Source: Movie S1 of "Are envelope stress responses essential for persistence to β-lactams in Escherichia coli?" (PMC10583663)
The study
The authors test whether the envelope stress responses of E. coli K-12 MG1655 matter for persistence, the survival of a few cells in a sensitive population exposed to high doses of β-lactam antibiotics that block cell wall synthesis. They use killing curves, fluorescent reporters and single-cell time-lapse microscopy.

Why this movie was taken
To follow individual cells through a whole antibiotic episode. Cells in a microfluidic plate at 37°C get fresh MOPS-glucose medium for 4 h, meropenem (6 µg/mL, sixfold the lethal concentration) for 3 h, then antibiotic-free medium. Grey is the transmitted-light image; green is mNeonGreen driven by the micA promoter, a reporter of σE envelope stress response activity. Yellow and blue outlines were drawn by the authors to mark two classes of cells they tracked. One panel; the stage (such as Growth or Recovery) and a clock, read as hours:minutes, are printed. Images were taken every 15 min. Scale bar 5 µm.

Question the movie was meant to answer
What happens to the shape, division and reporter fluorescence of individual cells before, during and after meropenem?

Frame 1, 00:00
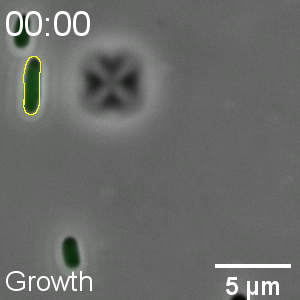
These are rod-shaped *E. coli* whose form depends on the peptidoglycan wall, a mesh that holds back turgor. Penicillin-binding proteins (PBPs) cross-link new strands into it, along the sides as the rod lengthens and at midcell as it divides. Meropenem will acylate these enzymes, in E. coli chiefly PBP2, needed for rod-shaped elongation, while the wall's own hydrolases can keep cutting. Cells may then lose shape or burst, and the movie asks what becomes of the few that survive.

The reporter reads a different envelope layer. From other work, the anti-sigma factor RseA holds σE at the inner membrane until misfolded outer membrane proteins or altered LPS trigger its proteolysis; σE then transcribes genes including micA. Because mNeonGreen is probably stable, its level reflects both synthesis and dilution by growth.

Now, in drug-free medium, the cells are intact: smooth, straight rods, with no bulges and no visible constriction. The outlined cell is about 3.8 µm long and its smaller neighbour about 2 µm, which fits different points in the cell cycle. Both carry modest reporter signal throughout the cytoplasm, consistent with basal σE activity, since E. coli needs σE even unstressed. One frame cannot show whether they are growing yet.

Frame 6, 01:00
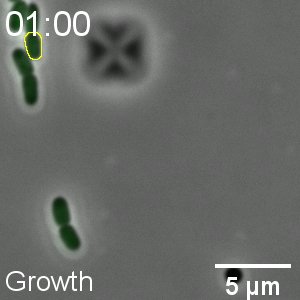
The cells are growing and dividing with an intact division machinery, which gives the drug-free baseline. The outlined rod lengthens from about 3.9 to 5 µm in 30 min while a constriction appears at midcell by 00:15 and deepens, and its daughters are apart by 00:45. By 01:00 one daughter is sharply constricted, and the outline now follows only one half of the other, so it has apparently divided. The smaller neighbour grows from about 2 to 3.7 µm and constricts deeply at midcell. Mass therefore doubles in roughly an hour, typical of glucose minimal medium.

In E. coli, FtsZ recruits the septal synthase FtsW and PBP3, and amidases then split the shared wall. The short gap between rounds may mean the first septum closed well before its daughters separated.

Reporter signal stays modest, but its balance with growth differs between cells. In the outlined lineage it falls by about a third over the hour, so synthesis lags behind dilution, probably as the cells settle to a lower basal σE activity. The neighbour's holds almost level while its volume nearly doubles, so there synthesis keeps pace with dilution.

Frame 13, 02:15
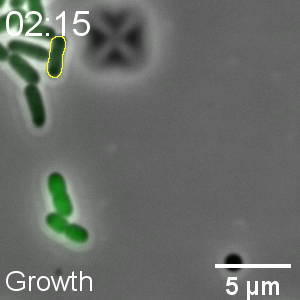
Before any meropenem arrives, one lineage strongly raises its σE output while it keeps dividing. In the isolated sister pair, reporter signal is already edging up as the mother constricts around 01:00 and climbs steadily in both cells, about threefold by 02:15, when both are constricted at midcell. The colony around the outlined cell stays dim in the same medium, so a general change in medium is unlikely.

The bright pair also grows more slowly, its combined length rising about 1.6-fold (3.7 to 6.1 µm) in 75 min, whereas one neighbouring cell gives two cells totalling about 2.5 times its length. Slower dilution would let stable mNeonGreen accumulate, but cannot explain the rise: the pair's total reporter grows about fivefold while its area grows less than twofold, so synthesis per cell mass must have increased. The near-synchronous rise suggests a state inherited from their mother, perhaps an outer membrane assembly defect that both activates σE and slows growth. Reporter copy number is an alternative. Synthesis now clearly outruns dilution in this lineage.

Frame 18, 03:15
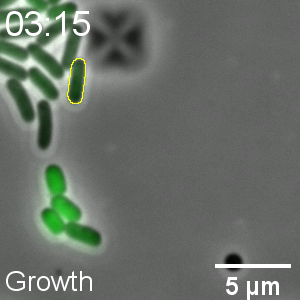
The high-σE lineage splits into two physiological states, still without meropenem. Both constricted cells finish dividing to give four granddaughters, three of which stay short, plump and bright, lengthening only about 10 to 20% between 02:45 and 03:15. The fourth, at the free end of the lower pair, lengthens from about 2 to 2.7 µm over those 30 min and becomes dimmer than its sister.

Its growth rate now approaches that of the dim, outlined cell, which lengthens from about 2.1 to 2.9 µm. The fourth cell's reporter level falls by about 15% while its area rises about 1.4-fold, so its total still increases, but less than in its relatives: micA-promoter output has probably fallen, and growth is diluting the inherited protein. In the three bright cells, slow growth helps retain the signal. The link between growth and σE output persists, but the state appears reversible. Unequal inheritance of envelope damage could explain the split; so could unequal reporter copies, though these would not readily explain the growth difference.

The dim colony keeps dividing normally, most of it with little change in signal, although one of its cells has begun to brighten by 03:15.

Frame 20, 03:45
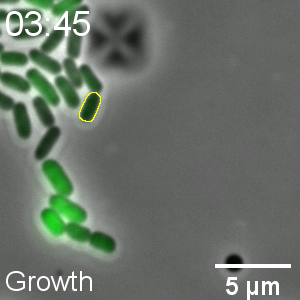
The high-σE lineage is leaving its slow-growing state one cell at a time, still without drug. The dimmest member shows a clear midcell constriction by 03:30 and by 03:45 is two sharply demarcated daughters, together about 1.3 times its earlier length. Both are dimmer than their bright relatives, supporting dilution of inherited mNeonGreen with lower new synthesis. Among the three bright cells growth is now graded: the one nearest the colony lengthens by about 30% and starts to dim, the next by about 15%, and the third hardly at all while its reporter keeps rising and becomes the brightest. High σE output and slow growth therefore still go together, and the earlier two-state split looks more like staggered recovery.

The outlined cell has divided by 03:30, and the outline now follows its outer daughter. The dimmest neighbour also divides; its daughters total about 1.4 times its length, matching hourly doubling. One colony cell brightens about 1.7-fold in 30 min while lengthening only about 15%, perhaps a milder version of the same state. Meropenem will therefore meet cells differing in growth rate and σE output.

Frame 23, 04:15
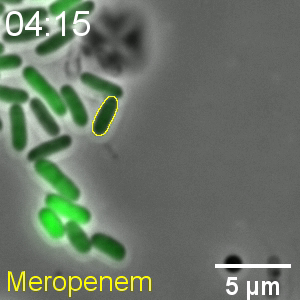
Meropenem has begun to kill within about 15 min of its first labelled frame: three dim colony cells near the pillar, intact at 04:00, are gone by 04:15. At least one leaves a pale, hollow envelope without reporter signal, so its cytoplasm has escaped. That is lysis, probably because hydrolases keep cutting a wall that inhibited PBPs can no longer repair. Any bulge before rupture fell between frames.

Many neighbours, including the outlined cell, are still growing as rods. It lengthens from about 2 to 2.7 µm over the half hour, and the brighter colony cell by about 1.4-fold without dividing. Biosynthesis therefore continues while wall assembly is being blocked, and rounding from PBP2 inhibition has not yet appeared.

Reporter also starts to climb in several previously dim colony rods, by roughly 1.6- to 2-fold between 03:45 and 04:15 although they are growing, so σE output has increased there. Envelope damage by meropenem may be the trigger, but the rise begins so close to drug arrival that crowding is possible too; in another E. coli reporter study ampicillin and mecillinam did not induce σE [PMC7698014]. The outlined cell and the rod beside it hold nearly level, so the response is not uniform.

All five high-σE cells remain intact; the brightest still lengthens only about 10%. Slow growth may spare it, but fast-growing dim cells also survive, so high σE is not shown to protect.

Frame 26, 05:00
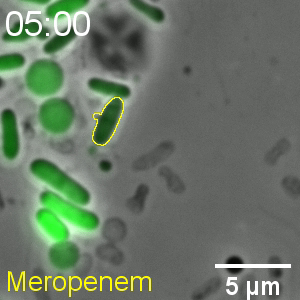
Meropenem now breaks the colony along two routes: lysis, and abrupt conversion to spheres that keep their cytoplasm. More dim cells disappear, and pale reporter-negative envelopes accumulate. The brighter colony cell is a rod at 04:30 and a sphere about 2.4 µm across at 04:45; its neighbour follows by 05:00. Switching within 15 min suggests that the weakened wall gives way and turgor expands the cell, rather than growth gradually rounding it. Retained mNeonGreen shows these are not ghosts; probably membranes and wall remnants hold them. Whether spheres are viable is not shown.

Colony rods that stay intact go on brightening, one by about 2.4-fold since just before the drug, even as they elongate. σE output is therefore rising in dying and surviving cells alike, without marking either.

In the high-σE lineage, one of the two dimmer cells rounds by 04:30 and the other is lost by 05:00. Its three brightest stay rods, lengthening about 1.2- to 1.3-fold without separating. That association could reflect slow growth rather than σE protection, since the dim outlined cell also survives, longer (about 3.4 µm) and wider, consistent with impaired PBP2. A small bump on its side, outlined as part of the cell, may be an early local bulge.

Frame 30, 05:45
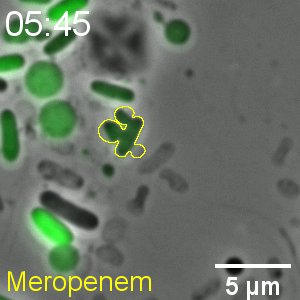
Meropenem survivors now fail in different ways, and high σE output does not prevent it. Of the three brightest cells, one is an empty envelope by 05:15. Another loses its reporter between 05:30 and 05:45, yet stays dark and rod-shaped while shrinking about 10%. Its membrane has probably leaked mNeonGreen and turgor without bursting, leaving larger contents inside. The third lengthens about 1.25-fold, so it is still expanding.

The outlined cell abruptly becomes lobed by 05:15, suggesting several local wall failures rather than one breach; its earlier side bump now looks like an incipient lobe. Some lobes contain reporter, hence cytoplasm, but by 05:45 widening outer parts lack it, perhaps swollen periplasm beneath outer membrane.

Near the pillar, a rod shortens, bulges by 05:30 and is a sphere by 05:45 with a small remnant beside it, supporting local extrusion. The outlined cell's rod neighbour barely grows.

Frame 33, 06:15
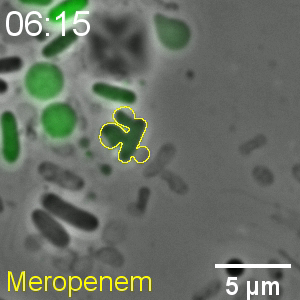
Meropenem eliminates the last reporter-positive cells of the high-σE lineage, so strong σE output did not spare any of its five members. The brightest rod expands slightly until 06:00, then by 06:15 loses its mNeonGreen and shortens about 10% while remaining a rod, just as its sibling did. A colony rod does the same by 06:00, making this a recurrent route: probably membrane failure that leaks protein and turgor while enough wall remains to hold shape. The lineage's sphere also lyses by 06:15, leaving only faint remnants, so becoming spherical is not a safe endpoint.

Near the pillar, the small sphere swells from about 1.7 to 2.3 µm across into a pale teardrop reaching its former remnant, with reporter diluted throughout. Perhaps its inner membrane broke and cytoplasm spread within a shared outer membrane.

The outlined cell retains its reporter, and its cytoplasm fills more of the side lobe. The two large spheres persist, one slightly smaller and brighter, and the adjacent rod barely grows. These remain candidates for survival, not proven persisters.

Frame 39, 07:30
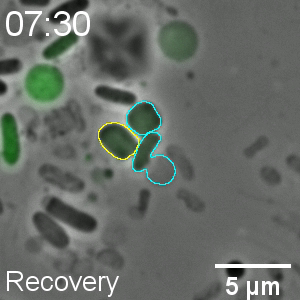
Recovery begins with fragmentation: the lobed cell, filling its lobes with reporter-containing cytoplasm until 07:00, appears by 07:15 as three separate bodies. Two former lobes and the old rod now have their own boundaries, and the lobes each gain roughly a quarter in projected area by 07:30. They remain dense with reporter, which suggests biosynthetic growth, though water uptake could contribute. Fission within 15 min of the first drug-free frame probably relied on membrane pinching at narrow necks, as wall-deficient L-forms do, rather than a restored septum; some compartments may already have been sealed. Which inherited a chromosome is unknown. The rod keeps a reporter-free bleb that widens from about 1 to 1.9 µm, probably outer membrane around swollen periplasm.

Washout does not rescue everyone. Of the three survival candidates, by 07:15 the lower sphere has lysed to granular debris and the adjacent rod has lost nearly all its mNeonGreen, while the upper sphere persists at the same size. Near the pillar, the teardrop first shrinks and grows denser by 07:00, then rounds and swells to about 2.6 µm while its total reporter barely changes, so water is crossing a still-intact membrane rather than the cell growing.

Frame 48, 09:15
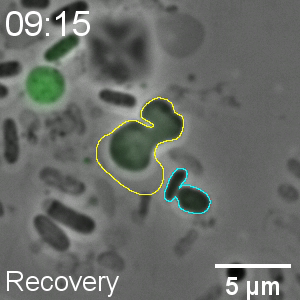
Recovery is now a contest between growth and rupture. The upper former lobe has lysed to debris by 08:00, so its earlier expansion did not mean survival. Its sister expands about threefold in projected cytoplasmic area and becomes a lobed dumbbell by 09:15. Its reporter density falls only by about a fifth over this expansion, so total mNeonGreen more than doubles: the cell is synthesising protein, not merely taking up water, though its paler interior suggests some swelling too. A widening reporter-free compartment on one side is probably periplasm under detached outer membrane.

The rod takes another route: by 08:00 cytoplasm buds into its bleb, probably through a wall gap, and grows to about 2 by 1.6 µm while the rod thins and shortens slightly, suggesting transfer as well as growth. This supports the bleb being periplasm; its empty part vanishes by 09:15, perhaps shed or ruptured, leaving the cytoplasm intact.

Death outlasts washout elsewhere: a bright rod loses mNeonGreen by 08:00, and the swollen teardrop by 08:15. The upper sphere stays intact without growing, so retaining reporter is not recovery.

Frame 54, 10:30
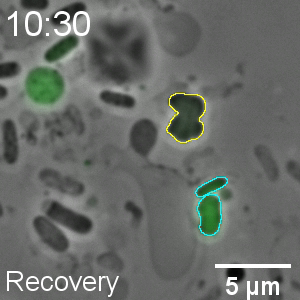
Recovery now favours whichever fragment escapes rupture, and the two surviving groups differ sharply in σE output. The former lobe keeps expanding into its reporter-free compartment until 09:45, then breaks apart by 10:00. One part leaves a huge pale envelope; another is a faint teardrop that loses its remaining mNeonGreen and shrinks, probably through a leaking membrane. Only a compact end fragment survives, lengthening about 10% to 3.2 µm by 10:30 while its waist deepens and its projected area gains about a quarter, close to pre-drug growth. Narrow necks probably let membranes reseal, isolating it from the rupture.

The bud parts from its rod by about 09:45, and a small round body lies beside them from 09:30. Reporter begins to climb in the bud at the same time, reaching about five times its 09:30 level by 10:30, and roughly doubles in the rod. The bud holds near 2.6 by 1.5 µm from 10:00 to 10:30, so shrinkage cannot explain this and synthesis must have risen. Outer membrane damage or loss may have activated σE. The surviving lobe fragment stays dim, so a surge is not required for its persistence so far.

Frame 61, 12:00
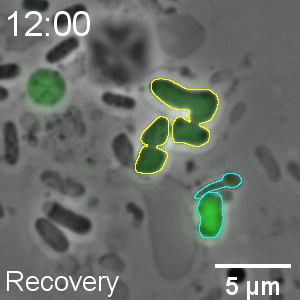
The surviving lobe fragment has become a proliferating lineage, the first real regrowth after meropenem. Its total projected area rises about 2.6-fold between 10:30 and 12:00, a doubling time of about 65 min, close to that before drug. One lobe is separate by 11:30, elongates, and by 12:00 is deeply constricted across its middle. This regular constriction suggests a working septal machinery, unlike the earlier irregular fragmentation. The rest extends a tube about 1.4 µm wide, as if renewed PBP2-dependent elongation is beginning to rebuild rod shape.

Reporter also climbs in this lineage from about 11:00 and is roughly threefold higher by 11:30 despite fast dilution, then levels off, so synthesis must have increased strongly. High σE output is therefore not tied to slow growth here; it accompanies recovery, perhaps as the envelope is rebuilt.

The bud brightens further but lengthens only about 10%. Its partner rod extrudes a terminal vesicle from 10:45, then thins and dims, probably losing cytoplasm. A bright colony rod loses mNeonGreen by 10:45; the upper sphere keeps its size and only fades slowly.

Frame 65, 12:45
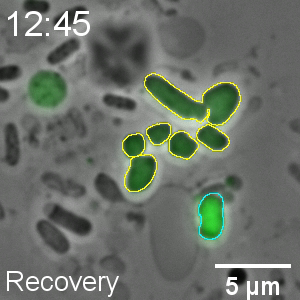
Division now runs ahead of shape repair in the recovering lineage. The previously constricted lobe separates by 12:15; its upper daughter splits again by 12:30 into two bodies only about 1.5 µm across. The neighbouring lobe forms a waist at 12:15 and also divides by 12:30. By 12:45 the lineage comprises seven bodies, two of them, the tube and its bulky partner, still joined, although area has risen only about 1.4-fold. Such closely spaced divisions support restored septal synthesis, probably at several sites accumulated in an oversized cell, and partition existing volume faster than growth replaces it.

Wall-guided elongation recovers unevenly. The tube reaches nearly 5 µm while staying about 1.3 µm wide, and a furrow deepens where it meets a bulky, roughly 2.5 µm body. Some fragments remain rounded; whether all have chromosomes is unknown. Reporter levels hold broadly steady despite growth, so σE-driven synthesis probably continues.

The bright bud barely grows. Its partner rod becomes a pale remnant by 12:15, with reporter mainly in the terminal vesicle, indicating cytoplasmic loss. The upper sphere keeps its size.

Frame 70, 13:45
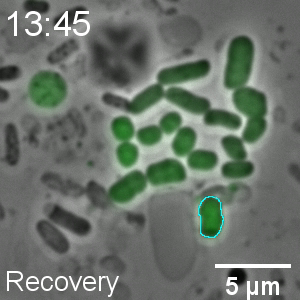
The recovering lineage is rebuilding the rod form while growing at its pre-drug rate. Projected area roughly doubles in the hour, and seven bodies become about seventeen. The tube separates from its bulky partner by 13:00, splits by 13:15, and yields four slim rods about 1.2 µm wide by 13:45. The bulky body narrows and divides, giving one rod about 3.5 by 1.7 µm and a second half that is itself dividing. This fits restored PBP2-dependent elongation, with shape corrected over successive divisions. Small rounded cells divide too, but remain stubbier. Sustained growth now supports most, though perhaps not all, fragments having inherited chromosomes.

Reporter persists through this doubling, so synthesis continues. It rises in two stubby sisters and is lower in the slim rods; perhaps σE output relaxes as envelope geometry normalises.

The bright bud fails to follow. It shrinks about 10% while its reporter peaks at 13:15, partly by concentration, then loses more than half of its signal by 13:45 without growing, resembling earlier leakage. Its strong σE output therefore did not secure recovery. The upper sphere persists without growing.

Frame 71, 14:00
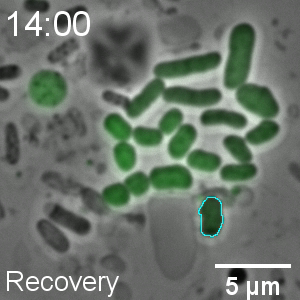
The recovering lineage is now repairing shape mainly by lengthening rather than dividing. Most rods grow about 1.1- to 1.25-fold in 15 min, and the lineage's total area by about 1.17-fold, matching the pre-drug pace of roughly one doubling per hour. The thickest lengthens from about 3.5 to 4.3 µm while slimming slightly, by less than a tenth, and one rounded, reporter-bright sister becomes visibly rod-like. Narrowing during elongation suggests new wall is being inserted by a working PBP2 machinery, correcting width without division. Division helps too: the bulky half separates unequally, releasing a slim daughter about 1.3 µm wide and leaving the distorted part in its sister. One stout cell also splits, giving about eighteen bodies.

The slim rods stay dimmest and the stubby sisters brightest, still consistent with σE output easing as shape normalises, though faster dilution could contribute.

The outlined bud loses about half of its remaining mNeonGreen without growing, so dilution is excluded. It keeps its shape and dark contents, pointing to membrane leakage. The upper sphere keeps its size and faint fading reporter, still without growth.

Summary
*E. coli* keeps its rod shape by balancing turgor against a peptidoglycan wall that it continually cuts and rebuilds. Before drug (00:00–03:45), cells grew and divided about hourly with modest micA-promoter output, except one slow-growing lineage in which reporter climbed from about 01:00. Meropenem, known to inhibit wall-synthesising PBPs, caused lysis by 04:15, while reporter rose in several rods still growing. Other cells became spheres, grew lobes, or lost mNeonGreen while remaining rods. By 06:15 no reporter-positive member of the high-σE lineage remained. The dim outlined cell became lobed by 05:15 and appeared as three bodies by 07:15, just after washout. One former lobe lysed by 08:00. The other expanded until it broke apart by 10:00, leaving one compact fragment whose area rose about 2.6-fold between 10:30 and 12:00. Its descendants divided to about eighteen bodies by 14:00, many again rod-shaped, probably through restored PBP activity. The old rod and its bud never proliferated.

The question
Before meropenem, most cells are dividing rods with modest reporter signal (00:00–03:45). During treatment, shape fails and no division is evident; reporter rises in several colony rods, about 1.4- to 3-fold by 05:00, but stays nearly level in the outlined cell that later founds the survivors, and is then lost from many cells by lysis or apparent leakage (04:15–06:15). Afterwards, one fragment keeps a low signal (10:30), then regrows and divides while its reporter rises about threefold (11:00–11:30) and rods return by 14:00. The bud brightens from 09:45 without dividing, shrinks slightly, and fades after 13:15. The movie answers the descriptive question clearly for these cells, though 15-min intervals miss the ruptures. Whether σE is needed for persistence is not answered: there is one recovering lineage and no mutant.

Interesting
1. A spontaneous high-σE, slow-growing state appears in sister cells without drug and partly reverses. It could be inherited envelope damage. The association is clear here, but its cause is uncertain, including possible reporter-copy variation. Test: add a constitutive second reporter and an outer membrane assembly marker in mother-machine lineages.

2. The proliferating survivor descends from a cell still growing when meropenem arrived, and only one of its fragments proliferates. Survival may depend on membrane resealing and chromosome inheritance rather than dormancy. The lineage is fairly certain, the mechanism speculative. Test: label DNA, inner membrane and periplasm, image every minute, and vary osmolarity.

3. Several rods lose mNeonGreen yet keep their shape and dark contents, even hours after washout. Membrane leakage could be a slow death distinct from bursting. Reporter loss is clear; leakage is probable, proteolysis less so. Test: combine propidium iodide, a membrane-potential dye and fluorescent proteins of different sizes.

